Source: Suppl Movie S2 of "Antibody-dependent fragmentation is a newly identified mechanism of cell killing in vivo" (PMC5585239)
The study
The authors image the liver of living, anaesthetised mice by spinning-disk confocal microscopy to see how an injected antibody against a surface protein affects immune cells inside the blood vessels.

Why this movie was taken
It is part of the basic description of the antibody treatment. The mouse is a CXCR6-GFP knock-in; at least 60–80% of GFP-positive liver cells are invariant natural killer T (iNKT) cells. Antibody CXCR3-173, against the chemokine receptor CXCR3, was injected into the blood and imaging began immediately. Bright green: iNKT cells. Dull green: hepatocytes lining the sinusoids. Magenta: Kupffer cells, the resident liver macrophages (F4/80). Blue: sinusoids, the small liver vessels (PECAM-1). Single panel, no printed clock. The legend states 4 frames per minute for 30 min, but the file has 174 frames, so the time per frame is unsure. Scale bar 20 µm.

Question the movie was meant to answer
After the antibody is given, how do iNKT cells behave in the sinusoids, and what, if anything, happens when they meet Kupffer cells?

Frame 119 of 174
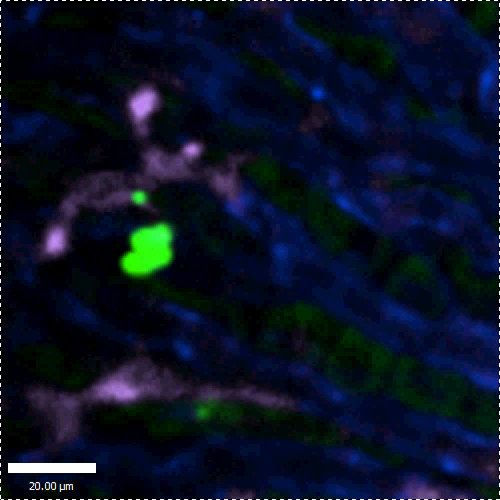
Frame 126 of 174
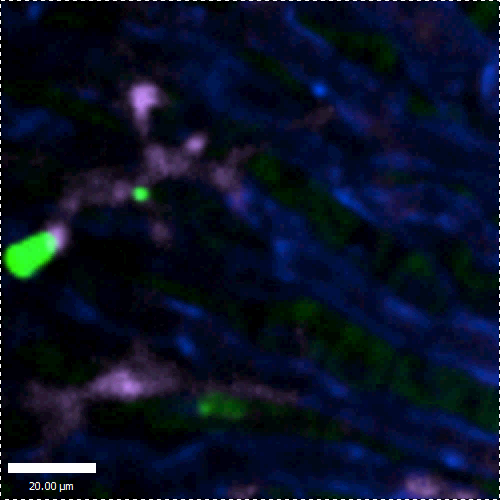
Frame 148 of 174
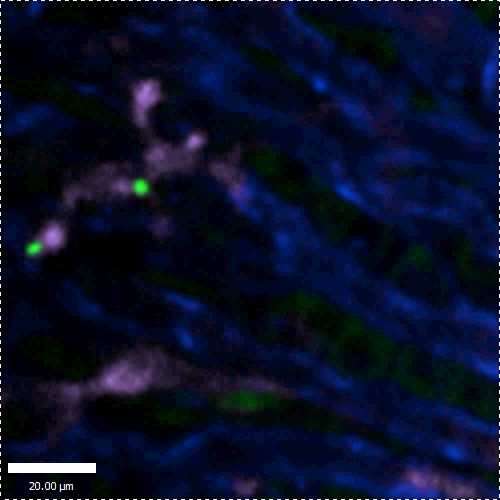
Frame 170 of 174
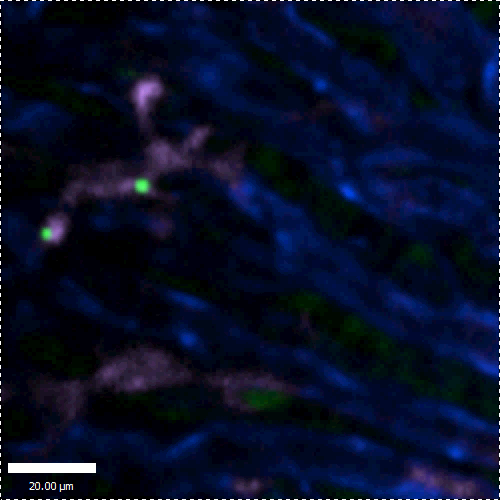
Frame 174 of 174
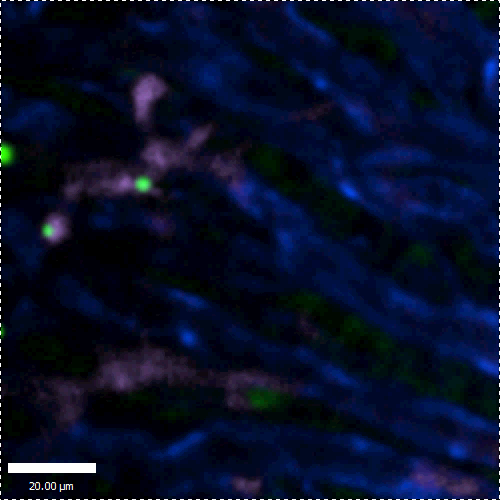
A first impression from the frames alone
A second piece appears at the end of an F4/80-positive strand and is drawn back to the knob. Frames show: the departing cell trails a tail toward the knob at frames 129-134 with a faint F4/80-positive strand meeting it; at frame 139 a small GFP-positive piece is at the strand's outer end, and by frames 144-148 it lies beside the knob, later overlapping it. The return is slow and spread over many frames. Inference: active retrieval by a tether, repeating the first event by the same macrophage. The break was out of view, so the donor is inferred.

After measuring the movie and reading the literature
Macrophage strand shortens as torn piece returns
In one filmed event, a liver macrophage arm was drawn out into a thin strand up to about 18 micrometres long behind a departing antibody-coated immune cell, and as the strand shortened over roughly ten to thirteen frames a torn-off piece of that cell came back to the macrophage.

Limits first. The strand is one event in one macrophage, was not found in the other treated field, and whether it pulls actively could not be tested on this file.

The antibody makes Kupffer cells hold and tear crawling iNKT cells. The observation concerns one torn piece afterwards, and it is real. At frames 126-133 a GFP-bright cell leaves a Kupffer-cell knob with a trailing tail; a thin F4/80-positive strand then joins knob and tail. The strand lies outside the green contour and is absent from that line before and after, so it is not spill from the bright cell. Its reach rises from 4.6-8.6 µm at frames 96-116 to 16.6-18.1 µm at 136-138 and falls to 7.1-8.4 µm by 148-152. Over frames 139-149 the piece closes from 17.7 to 4.6 µm from the knob, then creeps to 1.9 µm. Drift is too small to explain it.

The break is off-screen, as the first reader said, but green stays at the same place on the frame edge throughout frames 131-140 and the piece emerges where the tail end was. A different donor is unlikely.

Active retrieval by a tether is only partly supported. The approach is nearly constant, 1.6 µm per frame for eight frames, slower than I would expect of free elastic recoil; but slow viscous relaxation fits about as well and the clock is uncertain. Several measurements go against a simple tip tether: strand reach and piece distance correlate only moderately (r about 0.68), and at frames 143-145 the strand reaches beyond the piece. The piece may have ridden along the strand. Flow is a weaker rival.

Of five pieces followed, three moved 7 µm or more toward F4/80-positive material: this one, an earlier one here (about 15 µm), and one in S4 (about 7.6 µm, no thin strand). Two in S4 stayed put. S5 and S8 showed nothing similar in sampled frames, a weak negative.

The paper reports the tearing, its trailing-end origin, repeated loss and the stretched attached tail. I found no strand extension or return in what I read; Figs 1 and 4-8 were not opened. The legend names a single fragment; the movie shows two held by one macrophage. Macrophage processes that hold or pull targets are known from culture, as are pinched-off stretched protrusions. What remains new is one measured in vivo case, a modest addition. The decisive test is a larger volume film with a known clock and actomyosin blocked after contact.

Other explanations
(1) Passive recoil or slow viscous relaxation of a tether pulled out by the crawling cell. For: the strand lengthens as the cell leaves; the exponential fit is about as good as the linear one (residual 0.36 over 11 frames, 0.34 over 8). Against: free elastic recoil would probably finish within a frame or two. About 30% as main driver. (2) Blood flow carries the piece. For: both main-movie pieces return rightward and flow direction is unknown. Against: slow steady motion with simultaneous shortening. About 10%. (3) Piece rides inward along a strand that extends beyond it. For: strand reach exceeds piece distance at 143-145 and faint red is seen outside the piece. Against: overall extent still falls. About 30%; overlaps with the others because it concerns attachment, not driver. (4) Piece from another cell: under 5% (edge continuity). (5) Stage drift: excluded for knob-relative approach; z motion not excluded for changes in size or strand visibility. (6) Green bleed-through as the strand: excluded outside green pixels.

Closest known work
Nearest opened: PMC5585239 (source): same antibody-dependent tail tearing by Kupffer cells; left as new is one measured case of a thin F4/80-positive strand lengthening and shortening while the piece returns. PMC3791455 (opened in passages): cultured macrophage filopodia hold bacteria and retract; it says filopodia have been reported to pull targets toward the cell body, citing Kress et al. 2007 (PMC1913848; tried, could not be opened). Same: inward pull by a macrophage process; differs: culture, bacteria, and no inward movement of the attached bacteria there. PMC13253326 (opened in passages): macrophages stretch a protrusion of a living cell and a vesicle separates within one 30 s frame; differs: culture, tiny vesicles. PMC3022012 (opened in passages): rituximab gathers at the uropod and passes to macrophages as submicron puncta; differs: culture, no strand return in the passages read. PMC5048169 (opened in passages): Kupffer cells engulf anti-CD20-coated B cells in vivo; no strands in the passages read. PMC12716991: abstract only.

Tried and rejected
Straight-corridor strand measurement was unreliable because the strand bows to one side; replaced by a connected-component measure and red maps with green outline. That measure is noisy (11.6-18.1 µm at 136-140) and reads 7.6-9.2 µm at frames 60-75, from a leftward process, and failed at frame 65; so about 8-9 µm is its baseline before the event. Exponential versus linear fits did not separate mechanisms. Crawling speed, median 3.2-3.3 µm/frame, is about 13 µm/min at 15 s/frame, inside the range of Fig. 3c; compatible with 15 s, not proof. First-event gap signal (22-70 versus 0-1 at frames 3-12) was dropped as tether evidence: the baseline precedes arrival of that knob and the rise as the gap narrows may be knob blur. S3 and S4 were not counted as two replicates.

